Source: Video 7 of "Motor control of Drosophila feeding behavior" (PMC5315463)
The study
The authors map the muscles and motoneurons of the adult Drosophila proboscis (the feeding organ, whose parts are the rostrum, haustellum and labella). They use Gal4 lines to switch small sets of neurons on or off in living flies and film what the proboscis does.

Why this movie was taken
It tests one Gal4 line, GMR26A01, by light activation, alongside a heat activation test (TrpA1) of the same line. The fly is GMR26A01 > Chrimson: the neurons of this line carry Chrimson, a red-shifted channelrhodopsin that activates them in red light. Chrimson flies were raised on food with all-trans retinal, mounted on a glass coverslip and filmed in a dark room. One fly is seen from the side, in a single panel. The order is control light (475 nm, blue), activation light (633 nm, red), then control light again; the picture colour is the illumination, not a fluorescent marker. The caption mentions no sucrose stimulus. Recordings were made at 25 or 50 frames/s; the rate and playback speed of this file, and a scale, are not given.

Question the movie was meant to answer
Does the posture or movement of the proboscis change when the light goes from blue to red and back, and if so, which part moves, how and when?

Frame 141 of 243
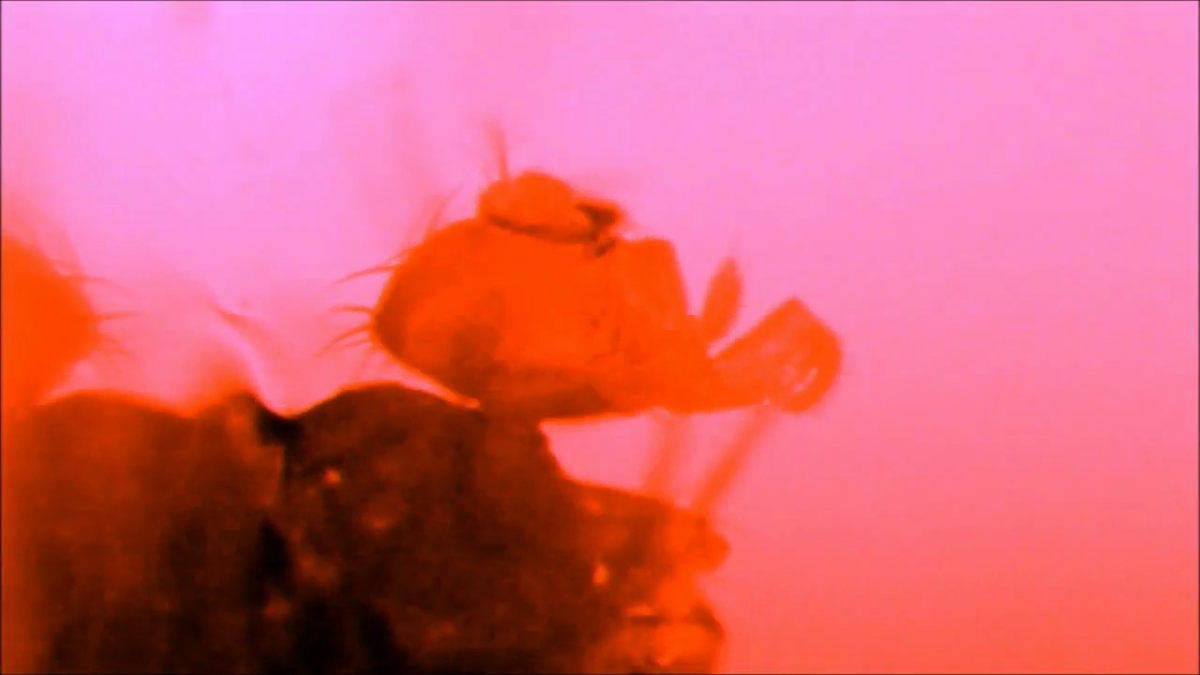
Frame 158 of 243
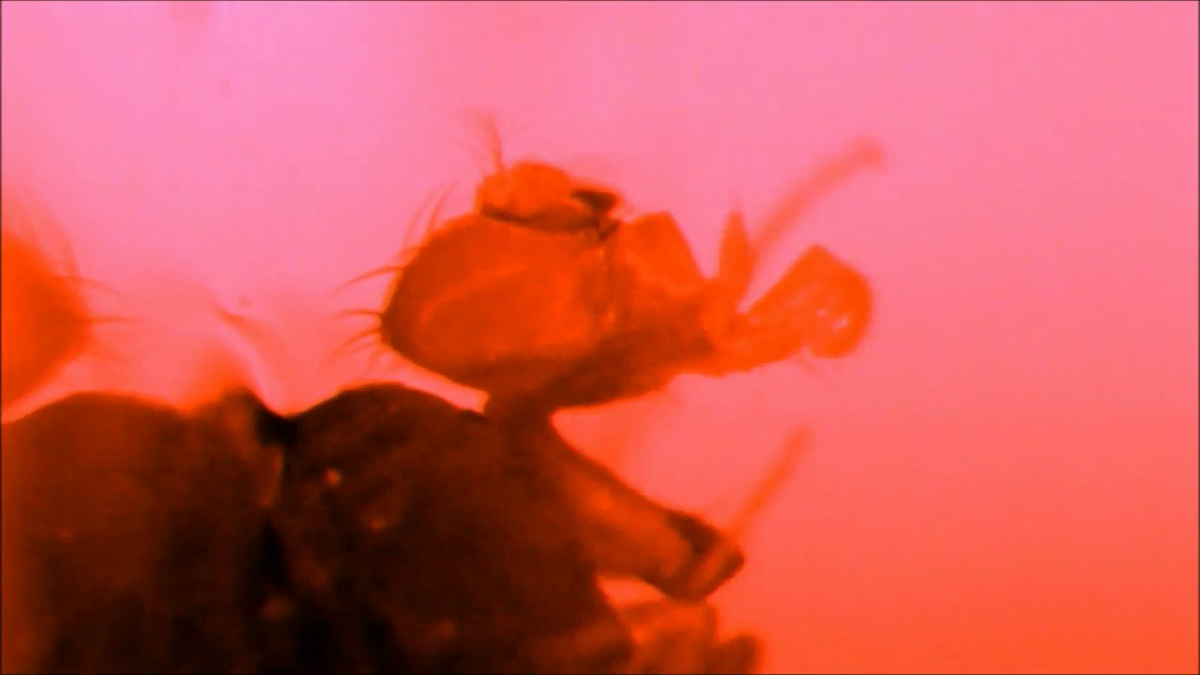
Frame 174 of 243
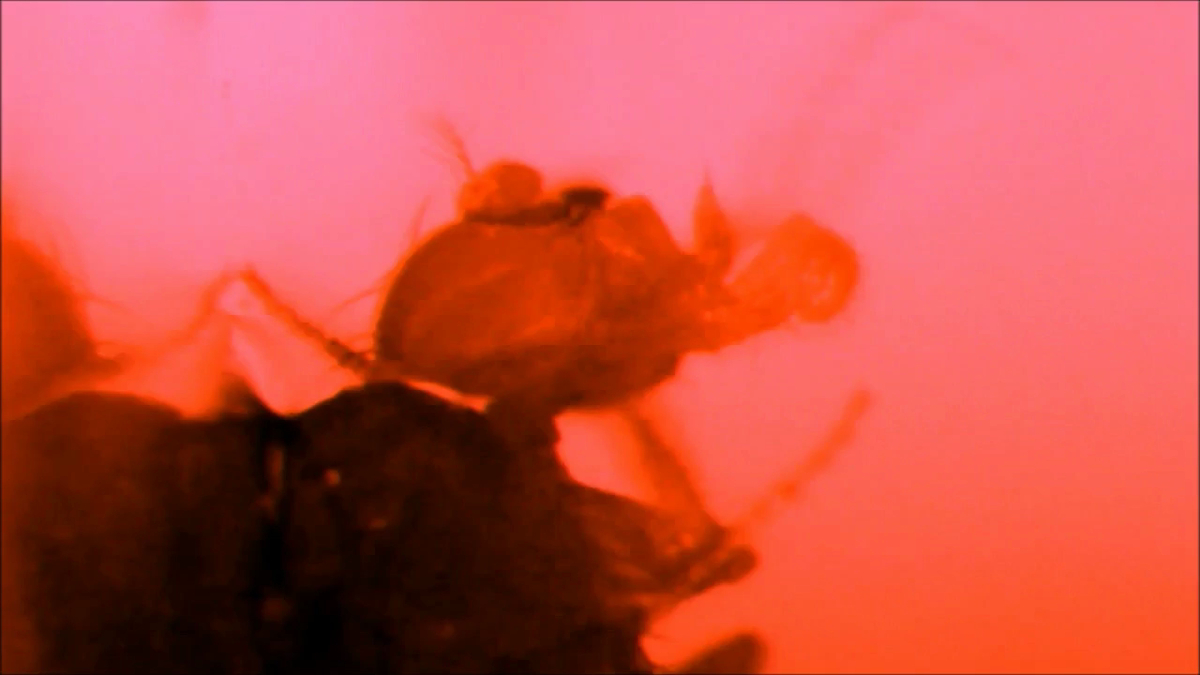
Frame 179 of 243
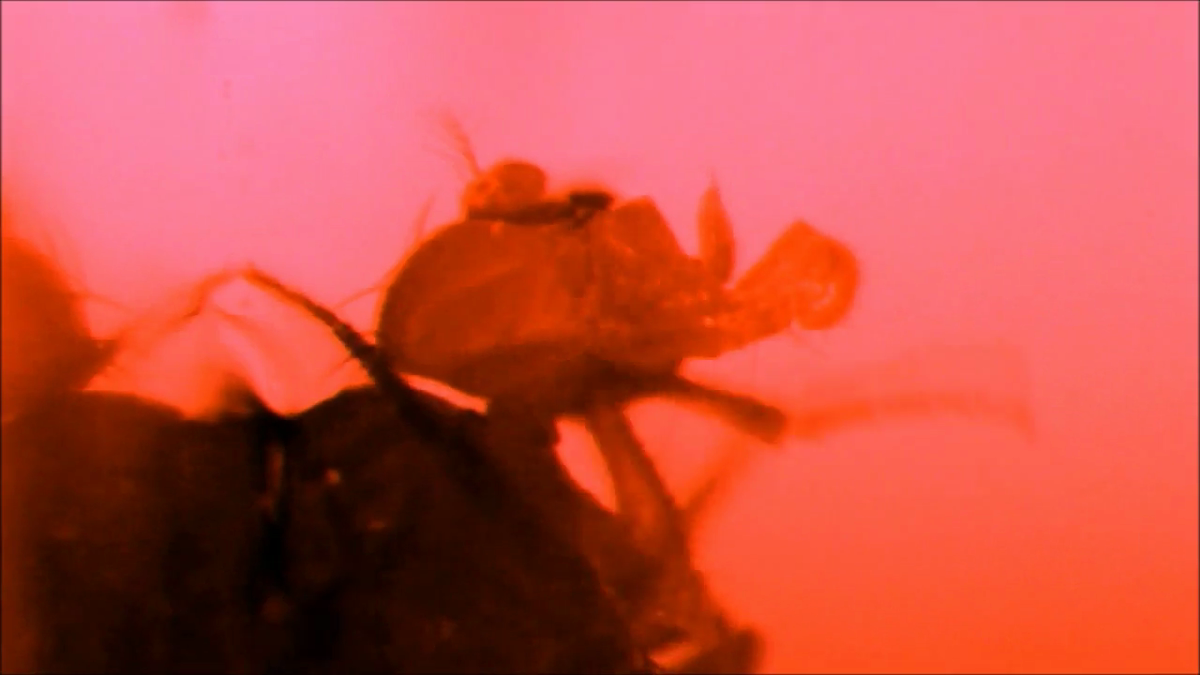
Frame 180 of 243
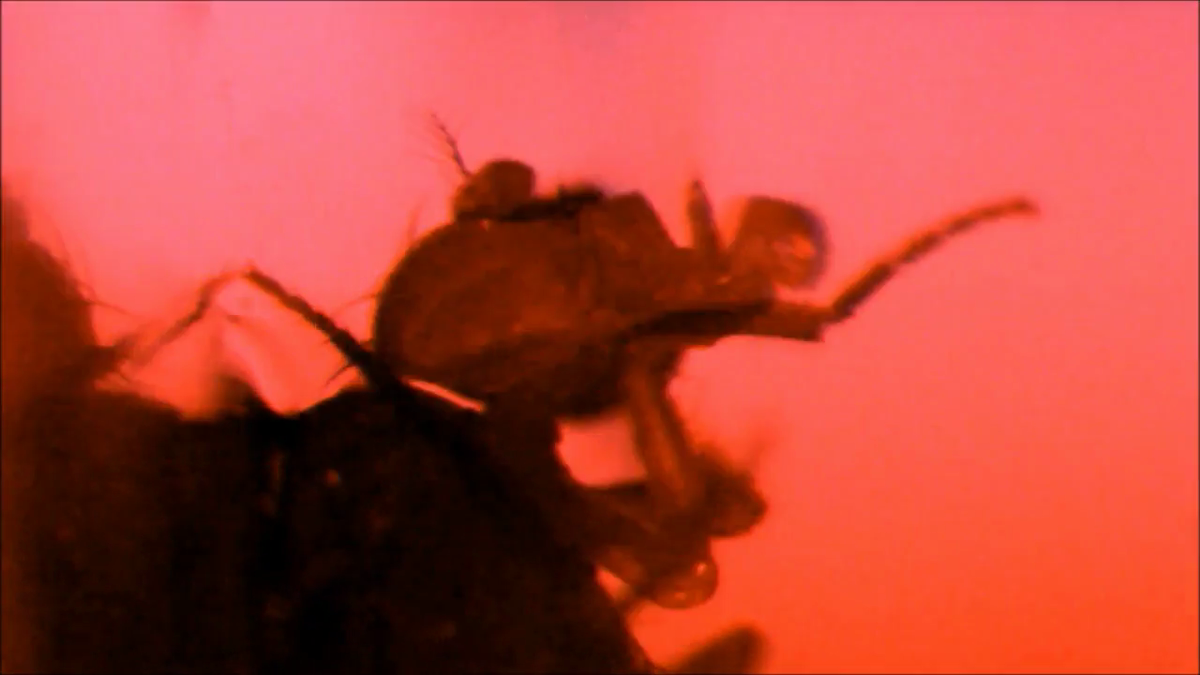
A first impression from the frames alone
Rostrum protraction starts shortly after red light, is held without cycling, and reverses when blue returns. Seen: the lower face is closed at 129, bulges at 131, and the rostrum with its palp is out by 134. It stays out in every sampled red frame to 180 and is withdrawn by about 185-187. There is no extend-and-retract cycle, pumping or visible fatigue. Established: a sugar taste response is normally a transient, ordered extension and retraction. Inference: Chrimson drive of GMR26A01 neurons gives the rostrum protractors a tonic posture command rather than triggering a feeding program. Retraction under blue light also suggests that Chrimson's residual blue sensitivity is too weak here to hold the rostrum out. Limits: one fly, one cycle and no genetic or no-retinal control.

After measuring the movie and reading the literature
Fly mouthpart stays out while red light shines
In the one fly of this film, whose GMR26A01 neurons are switched on by red light, the base and middle segment of the proboscis swing out together a few frames after red comes on, stay out until red ends and then fold back; the paper already reports this on/off hold, but calls it only "haustellum extension".

When red light replaces blue, this one GMR26A01 > Chrimson fly pushes its proboscis out, keeps it out, and folds it away when blue returns. I measured every frame with a silhouette that suppresses the legs. The front of the face sits at 681-684 px in early red, bulges at frame 131, reaches 783 px by 134 and 807 by 136, and is at 861-867 px in most frames from 160 to 173. It is 840 at 179, 822 at 180, 741 at 185 and 705 at 193. There is no extend-and-retract cycle. In the paper's sweet-neuron movie, the proboscis visibly extends, withdraws and extends again during red.

Some results go against the first reading. The haustellum opens as well as the rostrum advancing. The posture creeps forward, then loses about 27 px before blue; the head itself tips up during red and comes back afterwards. Closing is finished at about 193-195, not 185-187. And of four GMR26A01 films including this one, only three hold to the end: a chaGal80 mosaic fly goes partly back while red is on.

The core result is published. The authors predicted that constant motoneuron drive should give a constant posture, and write that haustellum extension in this line follows red light precisely, citing this movie. Their table gives 37 of 49 flies, against 0 of 70 controls, so a mere reaction to light is very unlikely. Heat gives the same posture.

What the paper does not name is the rostrum. Its scheme gives rostrum lift to MN9 and only the haustellum flip to MN2, yet its Figure 6A shows palps and rostrum forward, as do all four films. In the MN9 line the haustellum stays up beside the palp, so the postures differ. A later study found that mn9 extends rostrum and haustellum, mn4 extends the haustellum, and mn2D, the old 2-1, retracts the rostrum. The neuron behind this movement is therefore unsettled.

Seen: posture, timing and return. Untested: muscle activity, neuron identity, no-retinal flies, longer red. "Tonic command to rostrum protractors" is inference; recruited interneurons, another motoneuron or mechanical coupling remain open. The blue remark is weak because the blue dose is unknown. Overall: a real, correctly noticed event, already reported and controlled, with a modest open question about which joint and which motoneuron is driven.

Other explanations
1. Reaction to the light change itself. Against: 0 of 70 control flies scored; Fig. 9E, no significant red-only extension in w1118 > Chrimson; heat gives the same posture. <3%.
2. Display artefact or splice. Against: real shape change of ~180 px, no jump cut inside red. <2%.
3. A triggered, prolonged feeding response. For: 8-10 SEZ neurons, probable interneurons with weak GRASP to Gr5a; partial withdrawal in Video 10 and small late fall here. Against: no cycle; haustellum never swings down to the Gr5a posture; prompt off. ~12%.
4. Only head pitch. True for part of the rise; against as the whole: palps separate from the face by 134. ~3%.
5. Passive coupling (opening the haustellum pushes the rostrum out): a mechanism within the best explanation, untested. Fig. 5C shows haustellum extension without rostrum lift when GMR18B07 is silenced, against obligatory coupling.

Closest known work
PMC5315463 (source; opened): same line, light and film; reports the held, reversible extension; names only the haustellum.
PMC7316511 (McKellar et al. 2020; opened, selected passages): single-motoneuron CsChrimson activation. mn9 extends rostrum and haustellum; mn4 is the haustellum extensor; mn2D (the source's 2-1) retracts the rostrum from the extended position, marked as differing from the source. Clearing revealed extra motoneuron types in two source lines (GMR18B07, GMR81B12). Same: light-driven posture of proboscis joints. Different: casts doubt on MN2-1 as the extensor; my passage search returned nothing on GMR26A01, which does not prove absence from its tables.
Gordon and Scott 2009 (not opened; cited): constant MN9 activation, constant displacement.
PMC9292995 (abstract only): premotor pathway to proboscis motoneurons.
Left as new: only the remark that rostrum advance accompanies haustellum extension in 4 of 4 GMR26A01 films, and head pitch-up in this one; both are visible, unremarked in the passages read, and of minor interest.

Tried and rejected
Splices in red: none found. Latency in ms: not possible, rate unstated and 3/8 of frames near-duplicates. Cycling hidden by frame sampling: none in the per-frame trace; the positive control (Gr5a) was judged by eye, since the tracker was not run on other movies. Dip at 145 and blue-phase peaks: segmentation error and legs. Videos 8 and 12 were not opened because of the five-movie limit.

